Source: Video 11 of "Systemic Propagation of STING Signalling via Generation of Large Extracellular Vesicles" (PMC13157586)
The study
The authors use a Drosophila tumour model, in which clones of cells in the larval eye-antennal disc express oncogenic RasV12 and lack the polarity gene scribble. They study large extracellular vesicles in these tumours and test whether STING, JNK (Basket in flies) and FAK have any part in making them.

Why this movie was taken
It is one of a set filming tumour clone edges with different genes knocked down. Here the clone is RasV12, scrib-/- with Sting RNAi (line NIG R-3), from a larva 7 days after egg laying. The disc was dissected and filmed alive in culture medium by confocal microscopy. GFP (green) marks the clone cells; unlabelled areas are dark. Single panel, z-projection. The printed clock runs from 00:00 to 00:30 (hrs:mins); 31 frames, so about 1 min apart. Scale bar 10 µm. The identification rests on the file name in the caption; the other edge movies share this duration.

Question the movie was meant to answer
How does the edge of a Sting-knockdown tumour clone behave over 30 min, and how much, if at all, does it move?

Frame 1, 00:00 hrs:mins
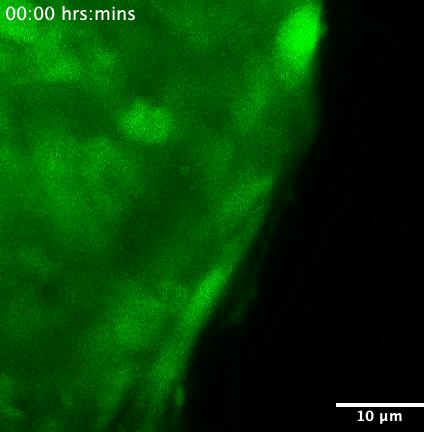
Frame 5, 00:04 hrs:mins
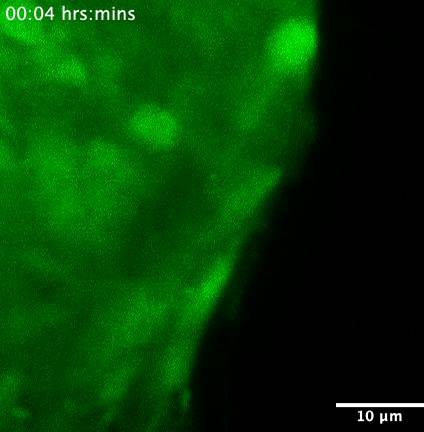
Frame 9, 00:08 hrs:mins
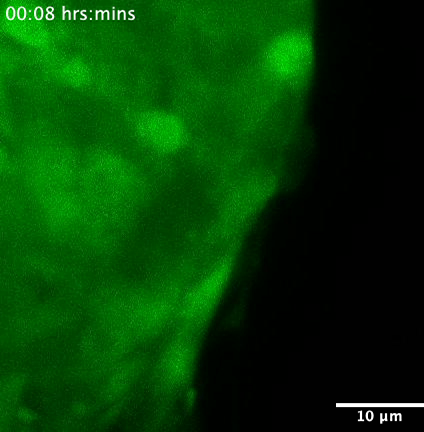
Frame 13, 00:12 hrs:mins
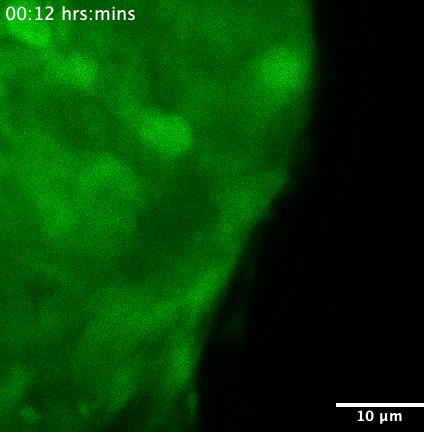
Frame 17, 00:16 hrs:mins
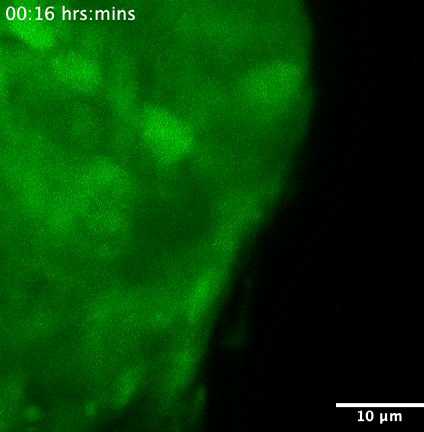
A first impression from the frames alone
The bright marginal cell moves along a path already occupied by a band that pointed away from it. Seen: at 00:00–00:05 a blurred band several µm long runs from the bright cell inside the margin toward the spindle cell. It becomes hard to see by about 00:08–00:10. The bright cell meanwhile moves steadily along the margin and then inward, and by about 00:20 its diffuse body lies about where the band was. The notes describe the cell's movement but not the band. Inference: the band could be the cell's own leading process, with the body translocating into it as in single-cell migration. It could also be a neighbour being displaced or covered. The path is smooth and persistent, and the deeper cell moves much less, so in-plane drift of the whole tissue does not explain it. Sinking or tilt could still explain the dimming and part of the shift.

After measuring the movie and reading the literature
Bright edge cell moves toward a vanishing streak
In one movie of a fly tumour with Sting knocked down, one bright cell at the edge shifts about 9.5 micrometres in 22 minutes toward a faint streak that first pointed at it, but most of the streak fades before the cell gets there, so the movie does not show a cell moving into its own arm.

What cannot be tested comes first: the movie is a projection with one GFP label, so neither depth nor who owns the streak can be measured. What follows concerns one cell in one movie.

The first reader saw a bright cell at the upper edge of a Sting-knockdown tumour clone, a streak leading from it under the margin, and the cell later lying where the streak had been. Most of this is in the pixels. For four minutes a streak about 6 µm long stands 25-36 grey levels above its flanks, clear of control sites, and its axis meets the cell within 1 µm. The cell then shifts about 9.5 µm in 22 minutes, within 0.8 µm of the early axis for 16 minutes. Neighbouring patches move under 2 µm, 7 of 9 the other way in x; a deep cell moves 3.8 µm by centroid, also the other way in x. Whole-tissue drift is out.

The suggested meaning, a body translocating into its own leading process, meets two difficulties. The lower half of the streak reaches control level by 8-12 minutes, with the cell centre still 6-8 µm away, and searching nearby positions and angles does not recover it. And the last stretch, 15-22 minutes, runs at 152 degrees, not 119, ending on the streak's inner side. The shared early direction is also that of the lower margin and spindle cell, though not of the near-vertical margin beside the cell.

Meanwhile the cell loses about 80% of its above-background signal while mean tissue signal rises. I infer rolling, sinking or local deformation plus some genuine in-plane shift. Against this, its edge width does not grow. The kymograph shows one continuous front, which favours a moving body, while a trough between streak and cell favours two cells. In the Fak-knockdown Video 14 a comparable streak comes to look like the side of a separate cell. A process withdrawn before the cell moved remains possible.

None of five other edge movies repeats it; in the three with trackable bright marginal cells, six cells moved 0.3-3.2 µm, leaving out two readings judged to be tracker jumps. The paper analyses only the clone outline (Fig 5f-g, Methods 4.3). Nearest opened work is live RasV12 cells with protrusions in fly midgut; motile disc cells with long protrusions are known from fixed tissue. Even the strongest reading would be a new case of a known kind. Low interest.

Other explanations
(1) The cell's own process with the body translocating along it (about 20%). For: axis meets the cell within 1 µm, shallow saddle, path within 0.8 µm of the axis for 16 min, smooth advance near 0.4 µm/min. Against: lower band lost 5 min or more before the body arrives; last heading 33 degrees off the axis. A process that was withdrawn before the body moved, or that left the stack, is not excluded. (2) The band is a neighbouring cell, dimmed, covered or re-exposed (about 20%). For: trough between band and cell at 0-1 min; similar band in Video 14 looks like a separate cell; late blob (about 137) is as bright as the early band (about 130). Against: a continuous moving front links the late blob to the bright cell in the kymograph. (3) In-plane drift of the whole tissue: rejected; 7 of 9 patches move in the opposite x direction at 20 min, all by under 2 µm; the deep cell moves 3.8 µm by centroid, also in the opposite x direction. (4) Saturation, duplicated frames or overall bleaching: rejected; bleaching or GFP loss of this one cell is not tested.

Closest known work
Nearest opened: PMC7366633 (passages): RasV12 cells in adult fly midgut form actin-rich protrusions and blebs and disseminate, with ex vivo live imaging. Same: live RasV12 cells, protrusions, relocation. Differs: gut, no scrib or Sting, no body following a band along a margin. PMC4322970 (opened in passages): Omb-overexpressing wing-disc cells move in plane and bear protrusions longer than a cell; authors state no live imaging. Differs: gene, tissue, fixed. PMC8971431 (passages): scrib-RNAi wing-disc cell migration with JNK, counts of migrating cells. PMC5042436 (passages; abstract): live migrating glia in eye discs; the passages gave no detail of how they move. Not opened: PMC11790904 and PMC7490296 (abstracts), neuronal leading process followed by soma translocation. Left as new: only a single, unproven example of such movement in a live Sting-knockdown eye-disc tumour.

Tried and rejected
Whole-tissue drift; overall bleaching, saturation, duplicate frames; simple defocus of the cell; a persisting lower band hidden by drift (shift and rotation search). A first patch-tracking script failed and was redone in a check. The peak tracker of a check snaps between neighbours and its output was cut off, so it was not used. Patch and centroid tracking disagree on the deep cell (about 1.5 against 3.8 µm), both opposite in x to the bright cell. Its contrast over local background falls 77 to 54 as background rises, so it is a fair but imperfect brightness control. Literature searches: checks.

